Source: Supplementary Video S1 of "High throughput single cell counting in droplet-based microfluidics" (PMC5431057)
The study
The authors enclose human cells or bacteria in water-in-oil droplets on microfluidic chips, and develop a laser-induced fluorescence method to count the cells in each droplet and follow their viability.

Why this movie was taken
It illustrates the encapsulation step for human cells at the highest density used. The cells are H1975 (human non-small cell lung cancer line, adherent in culture), suspended at 2 × 10^6 cells/mL. The aqueous cell suspension is flow-focused by a fluorinated oil (HFE7500) containing 2% surfactant, to make droplets of about 500 pL. The cell tube was kept on a vortex at 800 rpm to limit sedimentation. Single greyscale view, apparently transmitted light (imaging mode not stated for the movie); no fluorescence colour is shown. Playback is slowed 170 times; the recording frame rate is not given, and the frames shown carry no clock or scale bar. The file was matched to S1 by its caption, file order and content.

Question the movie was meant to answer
How do droplets form at this cell density, and how are the cells distributed among and within them?

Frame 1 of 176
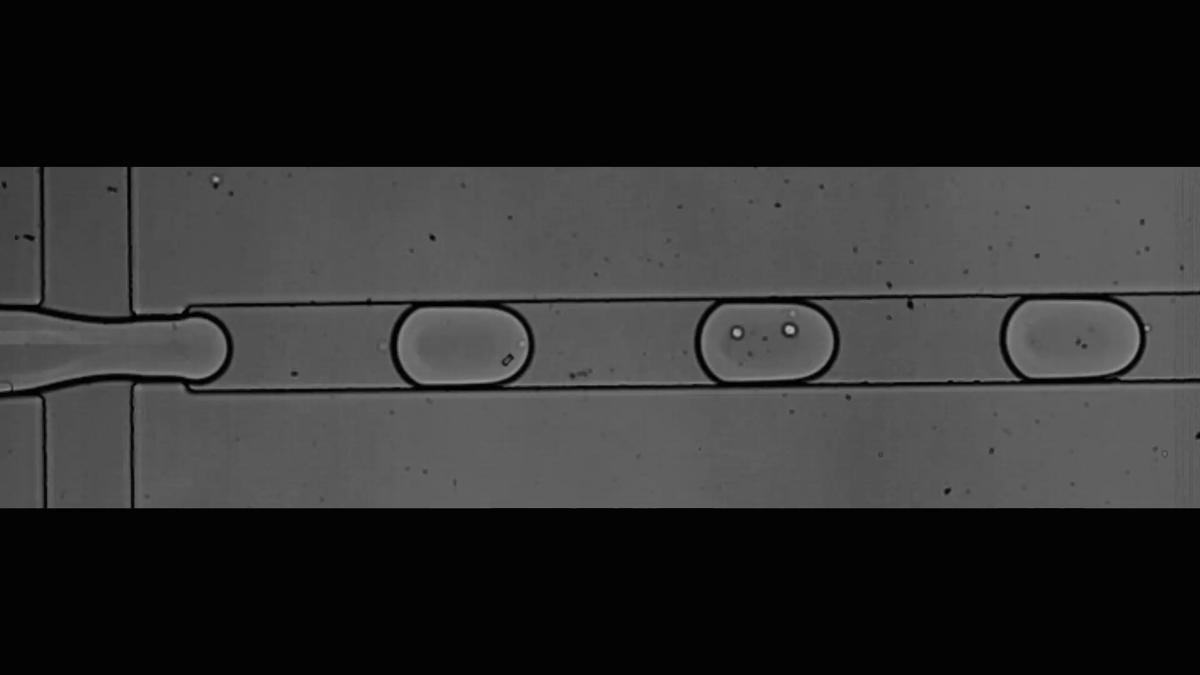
H1975 lung cancer cells, normally adherent, have been detached and suspended, and here they are being partitioned into water-in-oil droplets. The aqueous suspension enters the junction, where fluorinated oil from the two side channels squeezes it until the thread breaks. Surfactant coats each new interface and keeps neighbouring droplets from fusing, so each becomes a separate compartment whose cells can be counted and followed for viability. At 2 × 10^6 cells/mL, a 500 pL droplet should hold one cell on average. If cells arrive independently, Poisson statistics predict about 37% empty droplets, 37% with one cell and 26% with two or more; sedimentation or clumping would distort this, hence the vortexed tube.

Droplet production is already under way. A rounded aqueous finger has pushed through the junction without pinching off, and three similar, evenly spaced droplets, flattened against the channel walls, travel downstream. The middle droplet holds two separate, round, refractile bodies, probably H1975 cells rounded up without a substrate; their look alone does not establish viability. The other two show no clear cell. The angular particle overlapping the newest droplet looks more like debris or a crystal, and only motion will show whether it and the small specks travel with the droplets or sit on the chip.

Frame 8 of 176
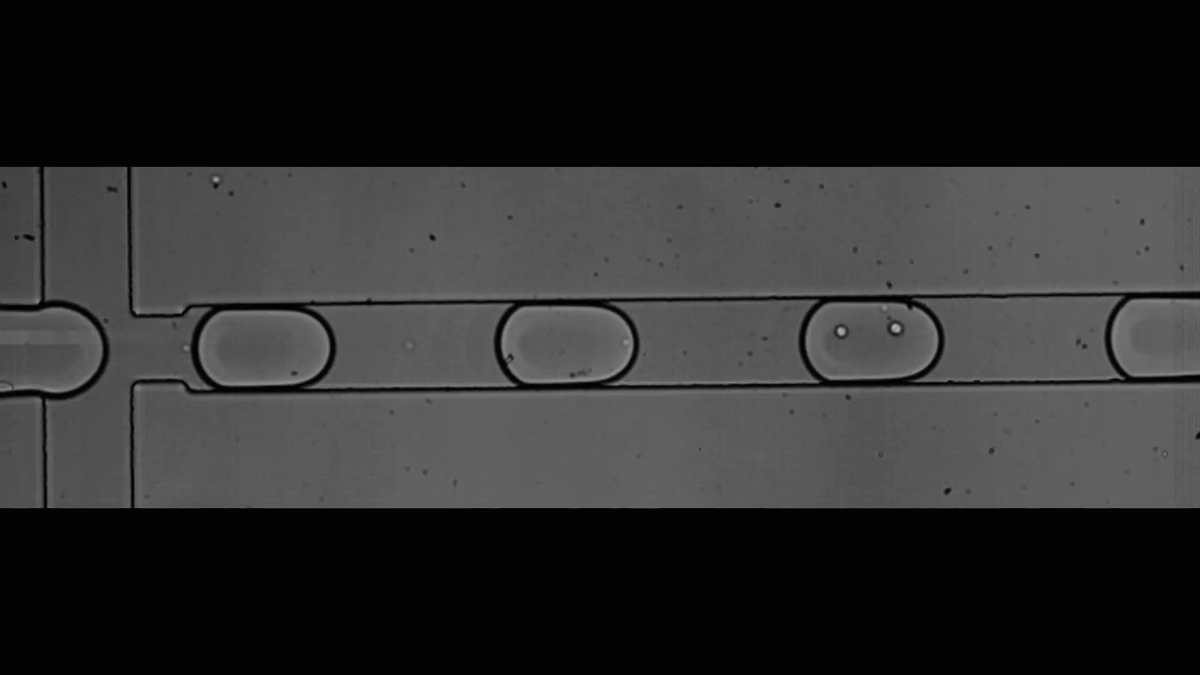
The oil has now cut a new compartment from the cell suspension. While the aqueous finger obstructs the outlet, oil probably builds pressure behind it and squeezes the thread, as modelled for another flow-focusing junction (PMC10971894). The neck thins to a narrow waist at the junction, breaks by the current frame, and interfacial tension pulls the remaining suspension back into a blunt tip. A tiny body just behind the new droplet could be a satellite left by the neck.

The new droplet shows no clear cell, so only one of the four droplets in view visibly carries cells, and it carries two. That is compatible with random loading but too few droplets to test it. The two presumed H1975 cells travel with their droplet, confirming that they are inside it. They are already moving slightly apart, by about 4% of their spacing, so they are not stuck together.

The angular particle and the dark specks stay still as droplets pass, so they belong to the chip. A fainter body at the front of the neighbouring newer droplet does move with it, but is too small and pale to call a cell.

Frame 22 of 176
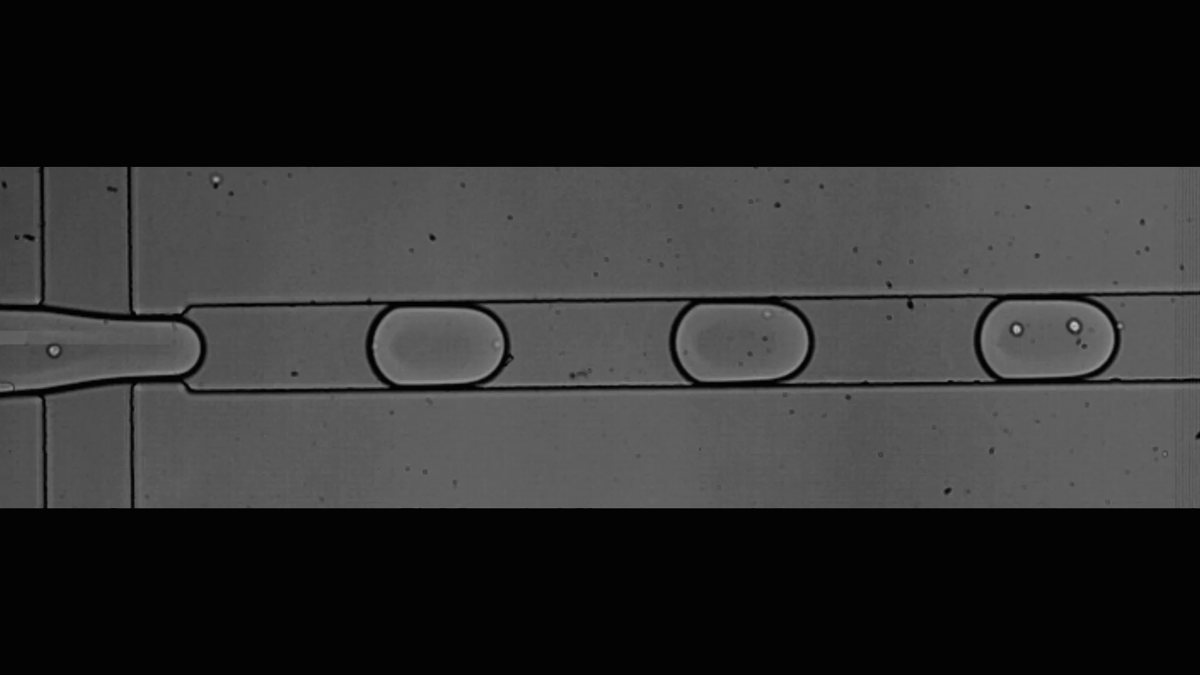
The cell suspension refills the junction for the next droplet and brings in a third presumed H1975 cell. The finger advances slowly at first, bulging into the side channels, then speeds up and narrows as it enters the outlet. The wide, blocking tip probably obstructs the oil until rising pressure squeezes it from both sides; no break has occurred yet. The round, refractile cell follows near the midline more slowly than the accelerating tip, so whether it joins this droplet or the next depends on where the neck breaks.

The formed droplets keep their size and spacing, so production is regular even though cell arrival need not be. The pair downstream stays well separated, carried along with its droplet.

A pale body drifting in the oil is overtaken by the newest droplet and then carried at its front, fitting a satellite droplet better than a cell. The similar pale body in the next droplet downstream, noted earlier, has slipped back from its front and may also be a satellite rather than cargo.

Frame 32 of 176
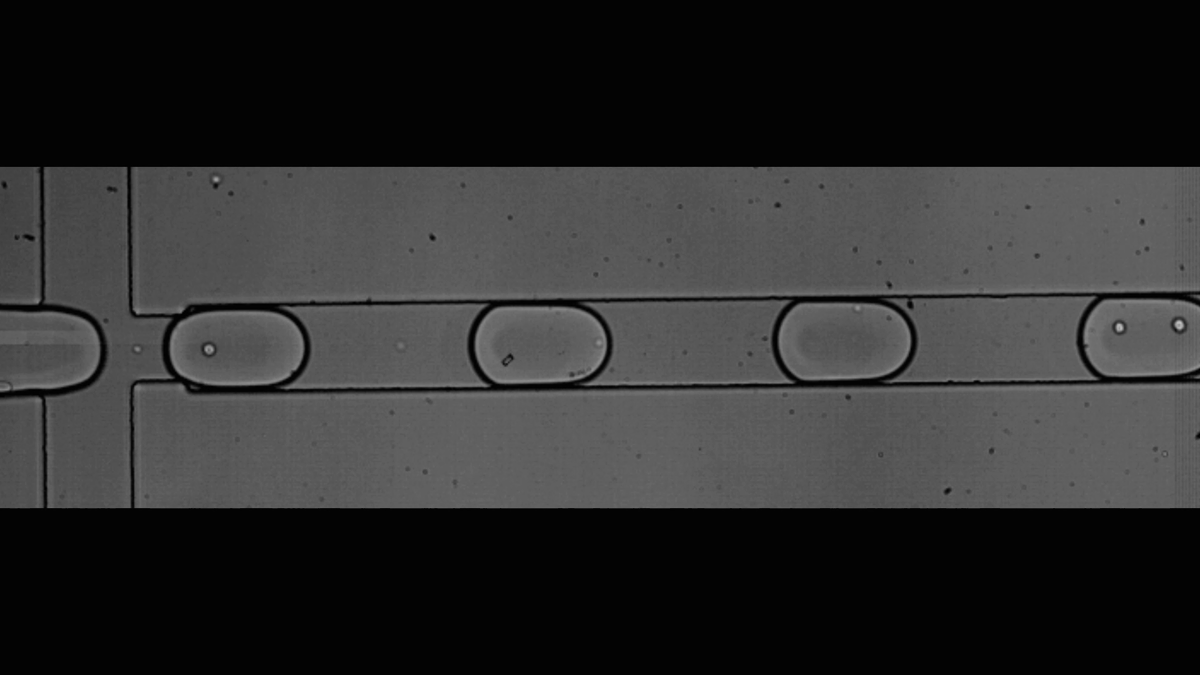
The third H1975 cell is now enclosed alone, and the timing of pinch-off decided which droplet received it. As oil squeezes the aqueous neck, suspension passing through the narrowing waist must speed up. The cell first moves forward at about the pace of the tip, then shoots ahead almost twice as fast, slipping just past the waist before the thread breaks. It ends up in the rear half of the new droplet while the remaining suspension recoils to a blunt tip. A slightly later arrival would probably have left it for the next droplet. The cell still looks round after this brief squeeze, which says nothing certain about its viability.

The visible droplets now carry one, none, none and two clear cells: equal-sized compartments, uneven loading, as expected if cells arrive at random. A tiny body again appears in the oil where the neck broke, strengthening the satellite interpretation. The paired cells remain separate and continue to drift apart: their spacing is now about 12% wider than at the start, mainly because the front cell, farther from the midline, creeps forward. Slow flow inside the droplet could do this.

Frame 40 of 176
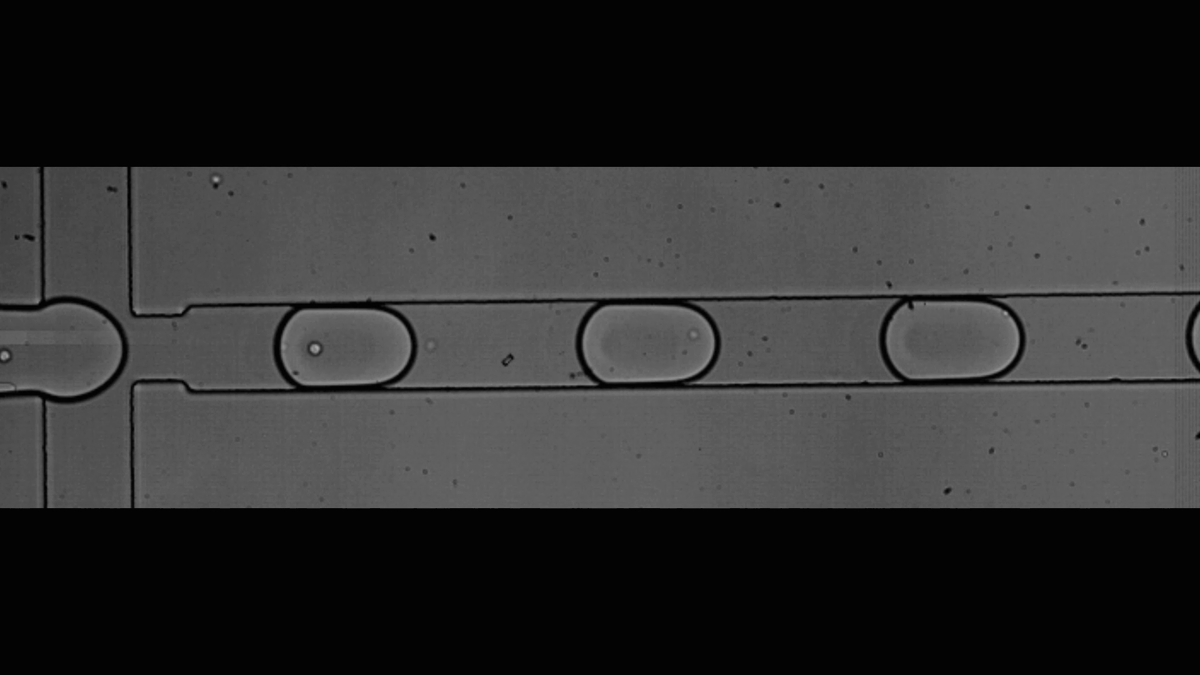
The junction is refilling with suspension and brings in a fourth presumed H1975 cell, round and refractile, well behind the advancing tip. As in the previous cycle, the tip swells into the side-channel openings and moves forward much more slowly than the finished droplets, probably because it has not yet blocked the outlet enough for oil to drive it downstream. Nothing has begun to neck, so this cell's compartment is still undecided.

The enclosed single cell stays in the rear half of its droplet, near the midline, but slips back by about 2% of the droplet's length, so any internal circulation there is slow. The two-cell droplet is leaving the field, and the two between still show no clear cell.

The tiny body left at the last break catches up with the new droplet's rear and now overlaps its edge; lying above or below the droplet, or merging with it, would look the same here. The pale body ahead lags and is nearly overtaken, again fitting a satellite in the oil.

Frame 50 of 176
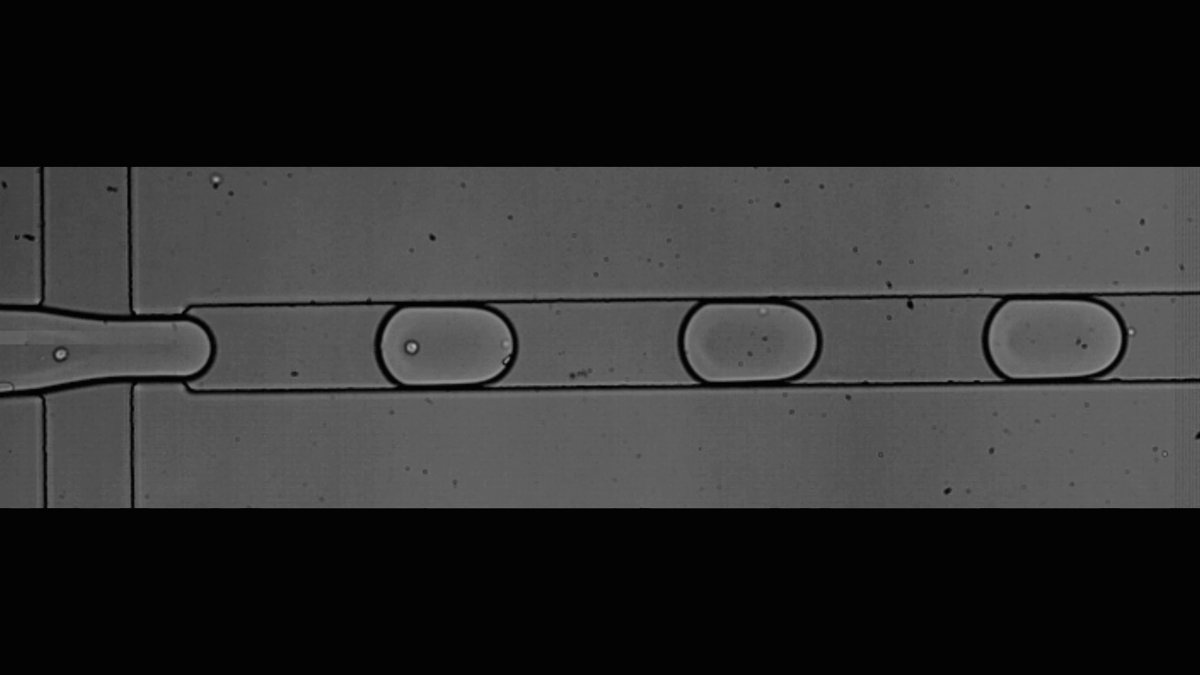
The suspension has entered the fast phase of another cycle, and the fourth H1975 cell now lies within the narrowing junction. Once the wide tip obstructs the outlet, oil probably squeezes the aqueous bulb from both sides and drives its contents forward into a slimmer finger. The tip accelerates until it slightly outpaces the finished droplets, while the cell, still in the wider part of the thread, advances at only about half that pace. The thread is tapered but unbroken, so the cell's compartment remains undecided.

The singly enclosed cell keeps slipping toward the rear of its droplet, near the midline, lagging the droplet by about 4% of its speed. The drift is steady enough to suggest slow internal circulation. The two droplets ahead still show no clear cell.

The small bodies are behaving like satellites in the oil. One at the leading droplet's rim has moved to just outside its front, so it was not cargo. The pale body on the middle droplet slips further back and sideways, perhaps lying above or below it. The overtaken one now overlaps the newest droplet's front.

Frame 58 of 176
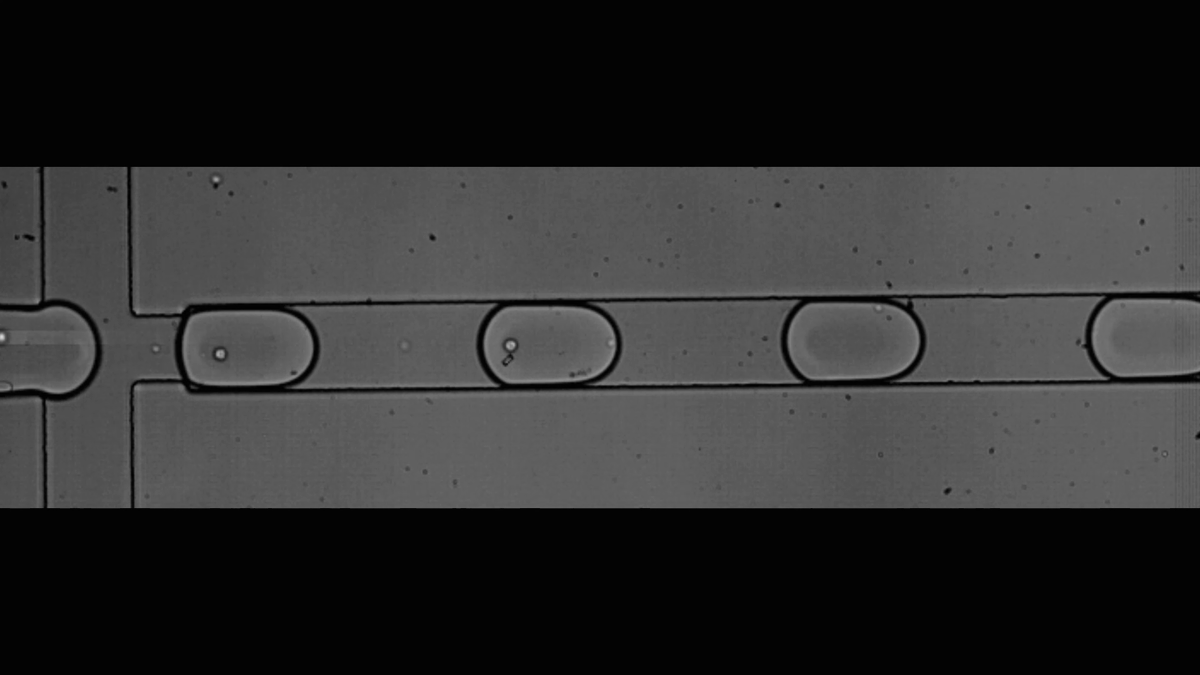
The fourth H1975 cell is now sealed alone in a new droplet, repeating the previous cycle closely. As oil pinches the aqueous thread, the cell first keeps pace with the tip, then moves nearly twice as fast through the narrowing waist, passing it just before the break. It ends up in the rear third, as its predecessor did, probably because both crossed the neck late. The remaining suspension recoils, and another bright body, possibly a fifth cell, is entering behind it. A tiny body again lies at the break, probably a satellite.

Counting from the first frame, six droplets hold none, two, none, none, one and one clear cells: about 0.7 per droplet, compatible with the expected mean of one in so small a sample.

A pale body falls behind the older single-cell droplet, while the body ahead of the leading droplet pulls away, showing that both travel in the oil.

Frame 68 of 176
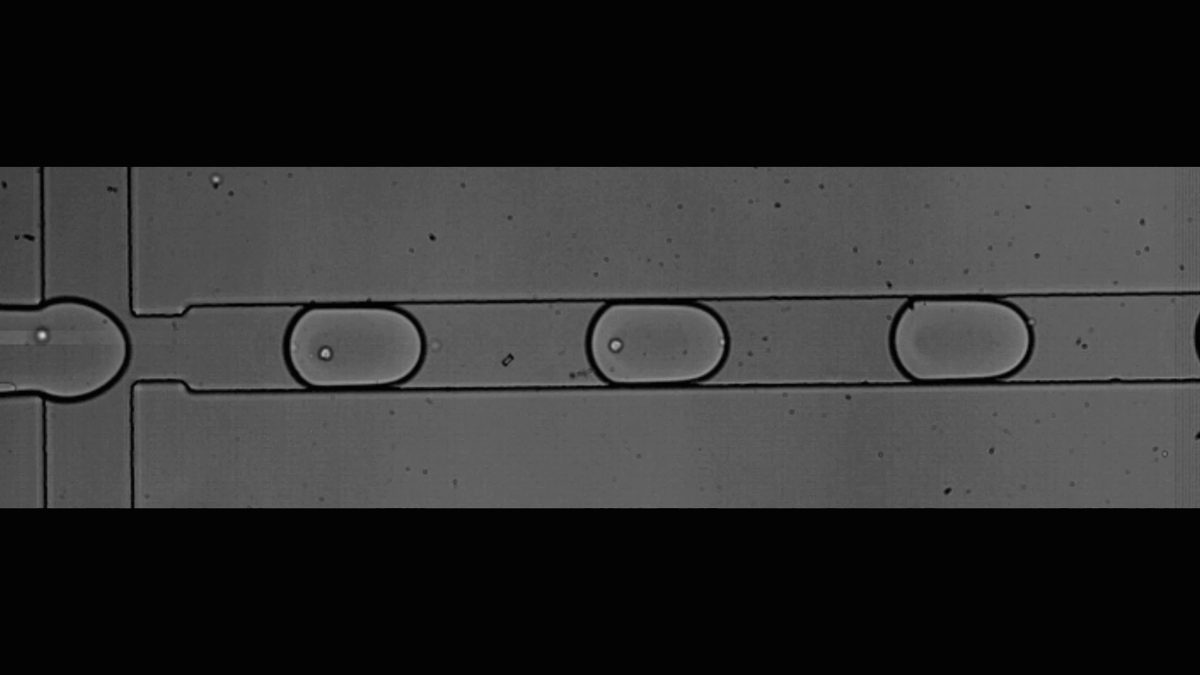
The body that entered at the last break now looks like a fifth H1975 cell, as it is round, refractile and carried along with the refilling suspension. It rides about a third of the way from the midline to the edge of the aqueous stream, unlike the earlier single cells, which came in nearer the midline. It advances slightly faster than the tip and closes a little of the gap, as expected while the stream spreads into a wide bulb and its front slows. The bulb has just begun to taper into the outlet. The finished droplets travel about three times faster than this tip, so most of their push probably still comes from oil passing around it. No neck has formed, and the cell's compartment is undecided.

The two singly enclosed cells remain in the rear of their droplets, each slipping back by a few per cent of the droplet's length at most. A much smaller pale speck keeps its distance behind the newer cell, so it is probably fine debris enclosed with it, too small to count as a cell.

The probable satellite from the last break has outrun the new droplet and now overlaps its rear edge, as in the previous cycle. A pale body ahead lags and is nearly overtaken, suggesting that oil speed differs across the channel.

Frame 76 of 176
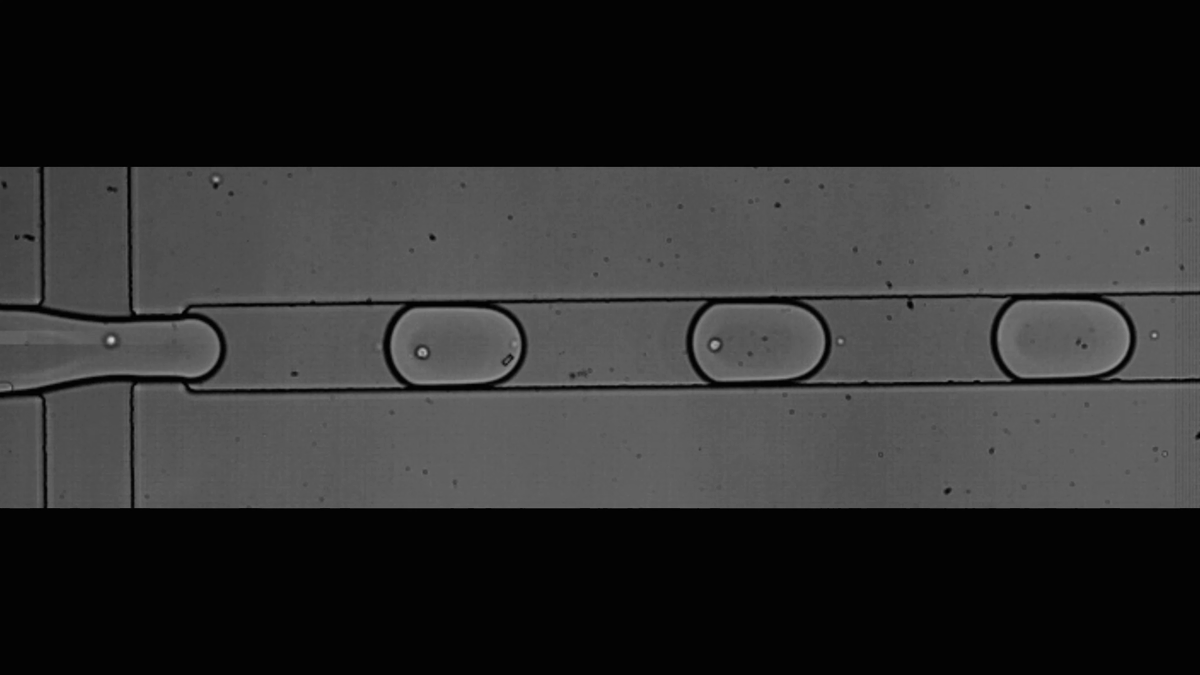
The suspension has entered its fast phase again, carrying the fifth H1975 cell into the tapering neck. Once the bulb plugs the outlet, oil building up behind it probably squeezes it forward into a slim finger: the tip accelerates from about half the speed of the finished droplets to slightly faster than them. The cell speeds up a step later, when it leaves the wide inlet, and now nearly matches the tip, as expected if the same flow must pass through a narrower thread. A slight waist is forming around the cell but has not broken, so its compartment remains undecided. Some frames repeat, so brief pauses are not stops in flow.

The two enclosed cells continue to slip slowly rearward, each by about 1–2% of the droplet's length. The angular particle seemingly inside the newest droplet is the fixed chip debris, not cargo. The body overlapping that droplet's rear has slipped out behind it, so it did not merge. The bodies ahead of the other two droplets pull away, again fitting satellites in the oil.

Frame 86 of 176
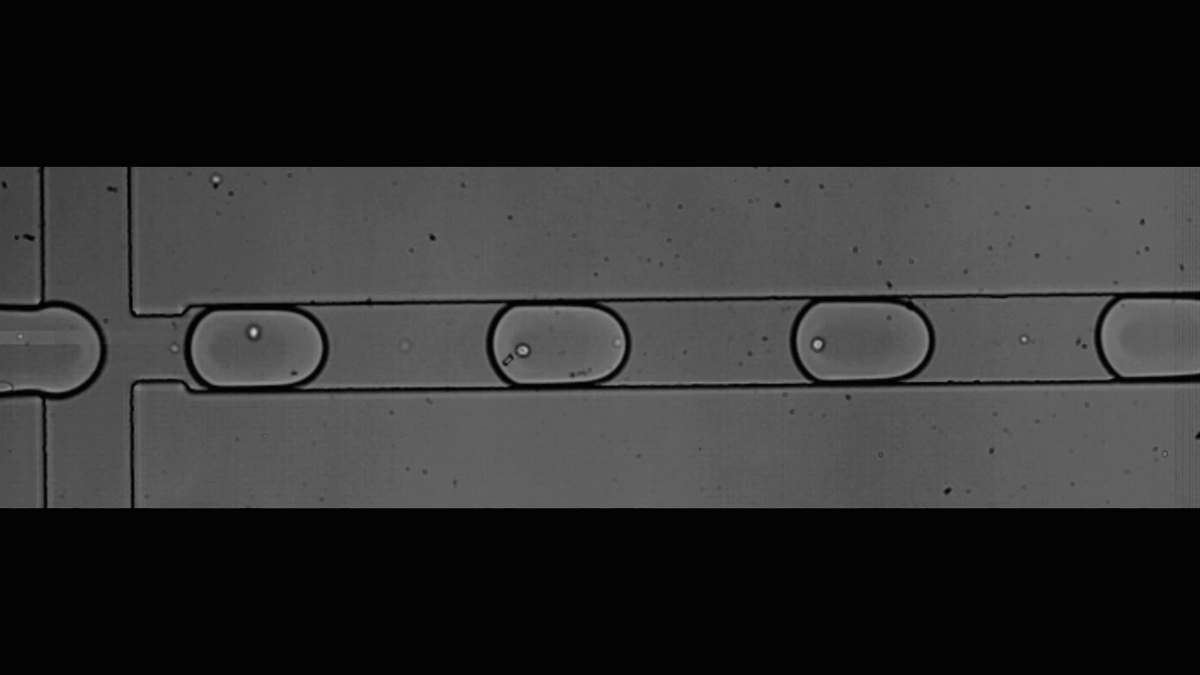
The fifth H1975 cell is now sealed alone in a new droplet, and it crossed the neck earlier in the cycle than the previous two. It slips past the waist while the neck is still broad, moving about one and a half times as fast as the tip, then slows to the droplet's pace before the break. This head start leaves it near the droplet's middle rather than in the rear third. The cell came in off the midline; the neck brought it closer, and it has moved back out on the same side, probably because the converging stream spreads again in the wider droplet without mixing across it.

Seven droplets now hold five cells: none, two, none, none, one, one, one. Three singles in a row can still arise from random loading. The recoiled suspension shows only a pale speck, too small to call a cell.

A probable satellite again marks the break. The previous one lags at about a quarter of droplet speed, while another moves nearly twice as fast as the droplets. Both lie near the midline, so they probably travel at different depths in the oil.

